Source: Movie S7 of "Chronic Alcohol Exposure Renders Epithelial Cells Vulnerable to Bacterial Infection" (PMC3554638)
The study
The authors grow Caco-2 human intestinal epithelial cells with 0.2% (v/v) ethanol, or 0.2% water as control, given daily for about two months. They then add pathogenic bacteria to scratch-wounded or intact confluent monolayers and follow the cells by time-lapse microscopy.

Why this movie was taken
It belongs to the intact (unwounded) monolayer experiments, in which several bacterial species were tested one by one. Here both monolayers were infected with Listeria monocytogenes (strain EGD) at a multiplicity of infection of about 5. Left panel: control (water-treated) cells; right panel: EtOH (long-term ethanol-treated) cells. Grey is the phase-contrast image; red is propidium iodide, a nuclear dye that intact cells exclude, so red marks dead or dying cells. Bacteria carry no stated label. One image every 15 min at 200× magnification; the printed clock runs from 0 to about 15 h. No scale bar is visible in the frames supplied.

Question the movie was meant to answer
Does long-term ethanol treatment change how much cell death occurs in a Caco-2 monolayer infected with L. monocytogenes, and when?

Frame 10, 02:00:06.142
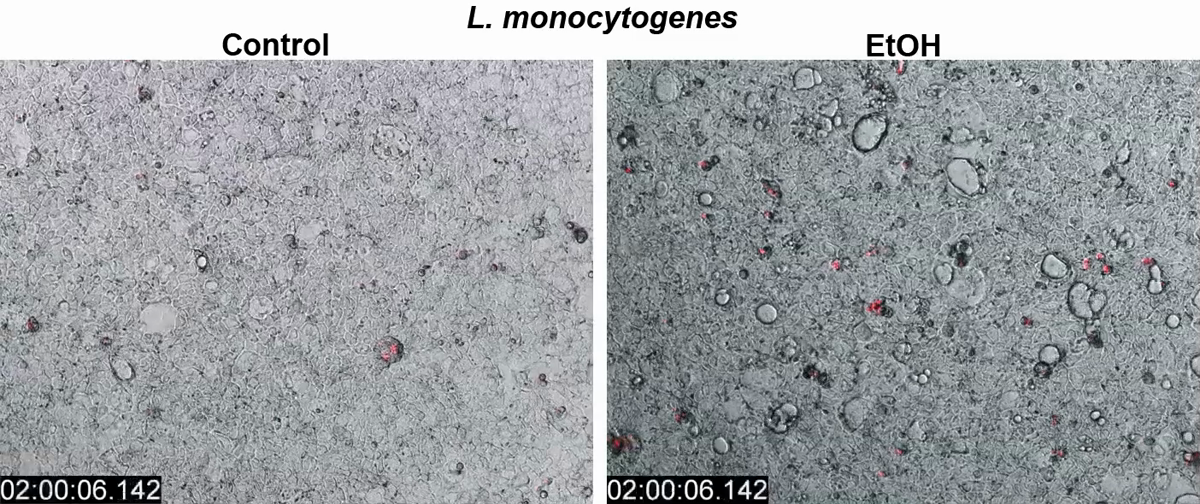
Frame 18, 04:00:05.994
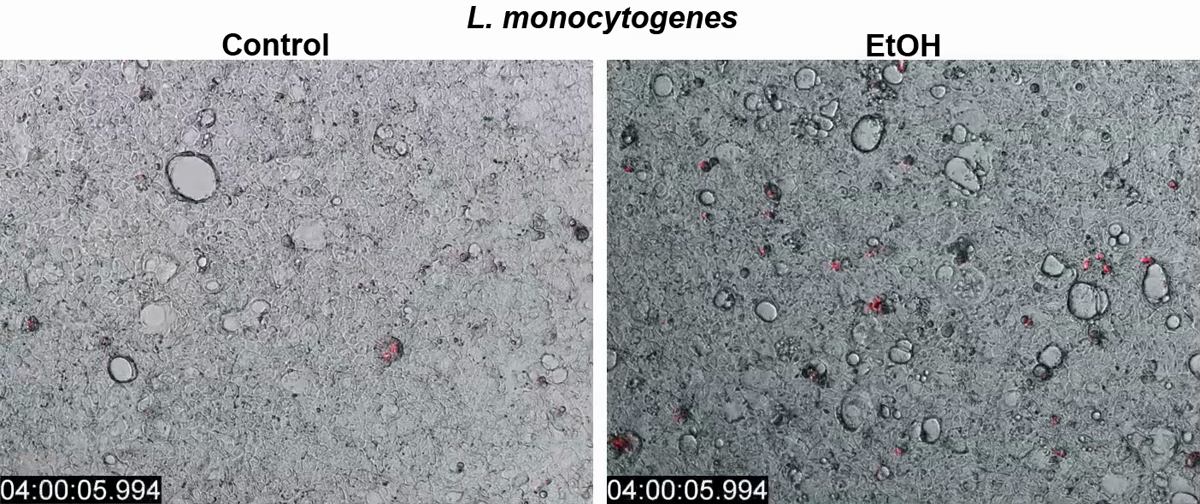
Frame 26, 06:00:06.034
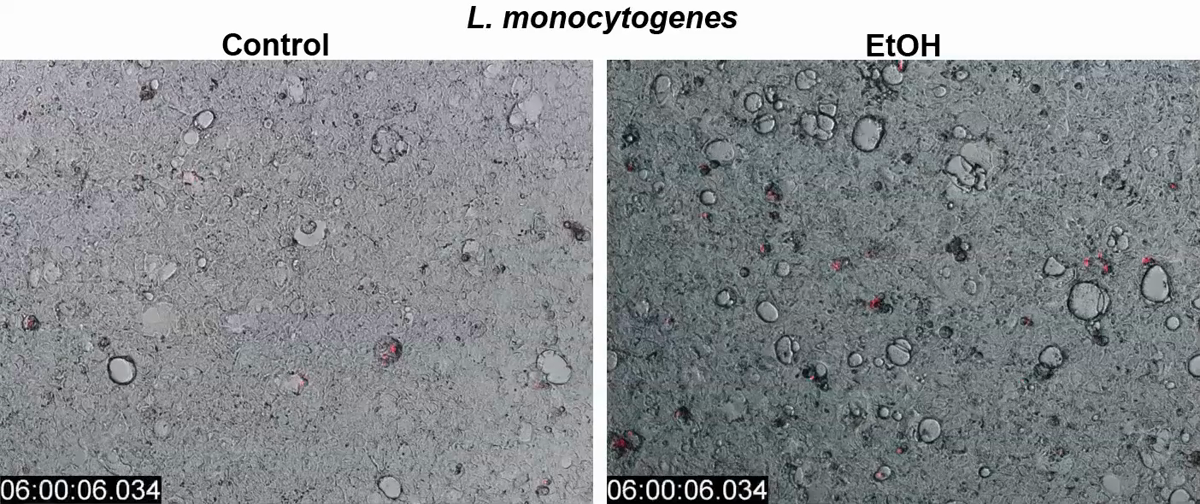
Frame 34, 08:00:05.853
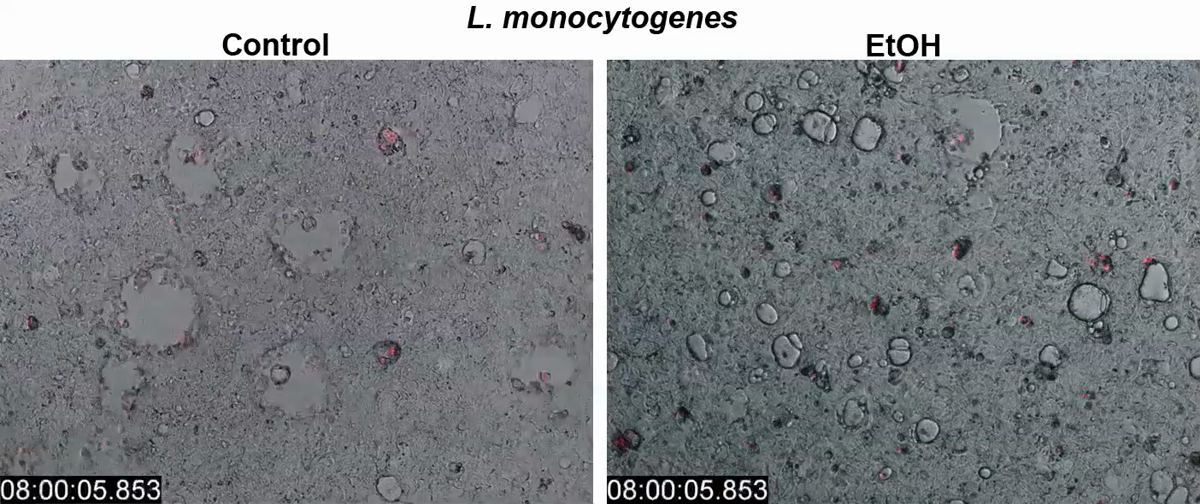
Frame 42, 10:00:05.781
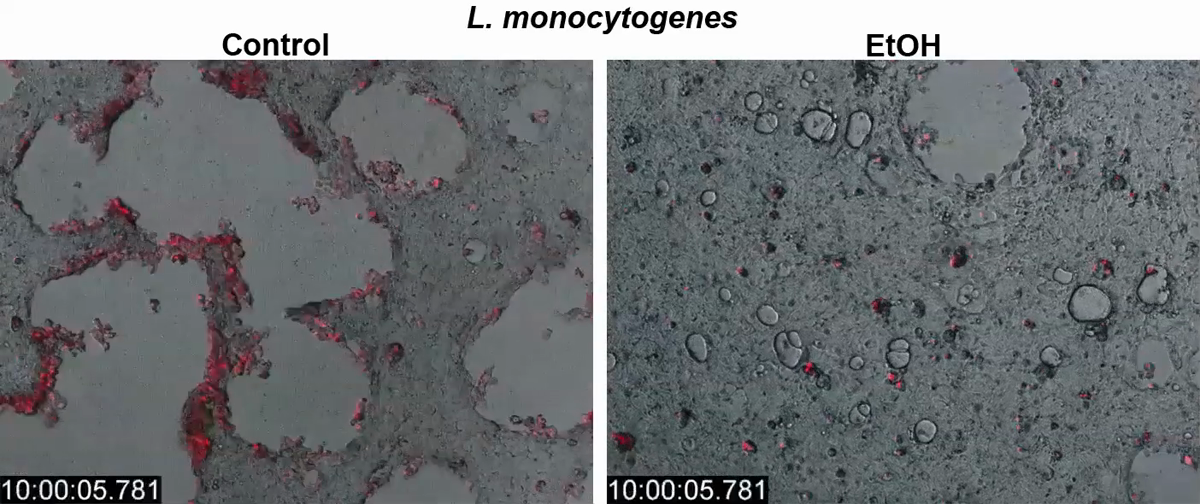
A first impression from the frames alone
Gaps open at places marked hours earlier by a fluid cavity or pale patch. Seen: most early control gaps open where a cavity had filled and emptied or where a smooth pale patch already lay, with little opening elsewhere until these gaps merge. The upper-left cavity empties by 04:45 and its site is a gap by 08:00. Known: domes are places where cells are lifted off the substrate by pumped fluid. Inference: a cavity may leave a lasting adhesion defect that later serves as the nucleation point for tearing, so epithelial fluid transport would set the geography of the infection's damage. Alternatively, cells that are already failing both lose their cavity and detach.

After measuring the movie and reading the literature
Infection holes open where fluid blisters had been
In one Listeria-infected gut-cell sheet, 7 of 8 closely followed early holes opened where a fluid blister or smooth pale patch had been seen earlier, but the link was weaker or absent in other infected sheets and its cause is untested.

What is missing comes first: bacteria are unlabelled, adhesion is not imaged and blisters were never suppressed, so cause is untested, and the by-eye sites were not chosen blind.

An intestinal cell sheet pumps fluid beneath itself, and where fluid collects the sheet lifts into blisters (domes). Do these spots mark where an infected sheet first falls apart?

In one control field they coincide. Of eight early holes followed closely, seven opened where a cavity or smooth pale patch had been. The field does not drift. Automatically, smooth areas recorded up to 4:30 lie inside the 8:15 holes for 34% of their area against about 5% for shifted holes, with no shift in 2,000 as high; a second normalisation and detector agree. By single hole the automated match is less complete: five of nine are strong, four have little or none. Three domes emptied one to three hours before a hole opened there.

A blister is not sufficient. Only 10 of 48 detected patches touch a hole, though many are small or shading; some control cavities and one emptied pair had not opened by frame 35. In the ethanol panel lasting cavities stay intact while the first hole opens at a flat patch; the match there is above chance but rests mostly on one hole. In two uninfected panels blisters come and go for 25 hours without such holes.

A rival is equally likely. The first two new dead-cell signals sit on emptied domes, and five of eight sites, including the one without a cavity, carry new red before opening. A local infection focus could puncture the dome and then loosen the cells. Yet three of eight sites opened with no earlier red. Some pale patches may simply be thin spots that grow.

Replication is weak. The wounded Listeria ethanol sheet repeats it by eye and in the centroid test, but only as a trend in the overlap test. Its control sheet does not repeat it. S. aureus gives one example, with a null centroid test. P. aeruginosa was not measured.

The passages read in the paper do not mention blisters or hole position, and Figure 4G skips the hours of dome growth. The nearest opened paper describes focal leaks in infected Caco-2 sheets; what is left as new is the link to earlier blisters. I judge it a real coincidence in one field, with partial repeats and no established mechanism.

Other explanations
(1) A local infection focus or cell death makes the dome leak and later loosens the sheet; the dome is a readout (about 40%). For: new red at 5 of 8 sites before opening, including the one cavity-free site. Against: no earlier red at 3 of 8; the upper-left dome formed by 2:45 before red there. Foci cannot be seen.
(2) Pale patches are small pre-existing holes or thin areas that enlarge (about 12%; may hold for the 2 pale sites). For: the 'pale' patch is smooth from frame 1 (texture 0.3-0.5 of field). Against: true gaps are smoother (0.04-0.1), and other sites were clear cavities.
(3) Shading or detector artefact (about 5%): right-edge shading gives false patches, but two normalisations, two detectors and the eye agree and drift is negligible.
(4) Chance in one field (about 3% for this panel); generality is a separate matter and is weak.

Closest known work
Nearest opened: PMC8402498 (matched passages): E. coli haemolysin causes focal leaks and cell detachment in Caco-2 sheets. Same: focal opening of an infected Caco-2 sheet. Different: other bacterium, and no link to earlier domes in the passages read. PMC9257086 (matched passages): Listeria-infected MDCK cells lose traction and are squeezed into mounds at about 24 h; supports the focus rival, but mounds, not holes. PMC10690596 (opened; search words gave no match; abstract only): dome-cell stiffness, no infection. Abstract only: PMC13469578 (spontaneous holes), PMC11525174 (monolayer rupture), PMC6363384 (Listeria foci). Nine searches found no paper relating infection holes to former domes. Left as new: only that positional link, in one field with partial repeats.

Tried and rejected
PI test of a check rejected (missed a visible case), replaced in control only by a check. 'Every first gap has a cavity': rejected (64,114; 4 of 9 segmented gaps with <=32 smooth px). 'Any cavity predicts a gap': rejected (10 of 48 patches touch a gap; lasting EtOH cavities). 'Collapse is always followed by a gap': rejected (emptied pair; EtOH cavity at (553,225) shrank with no hole by frame 49). General rule across movies: not established (S4 control and S6 centroid tests null). Not run: blind annotation; S5 measurement; labelled bacteria, adhesion imaging and dome suppression are impossible here.

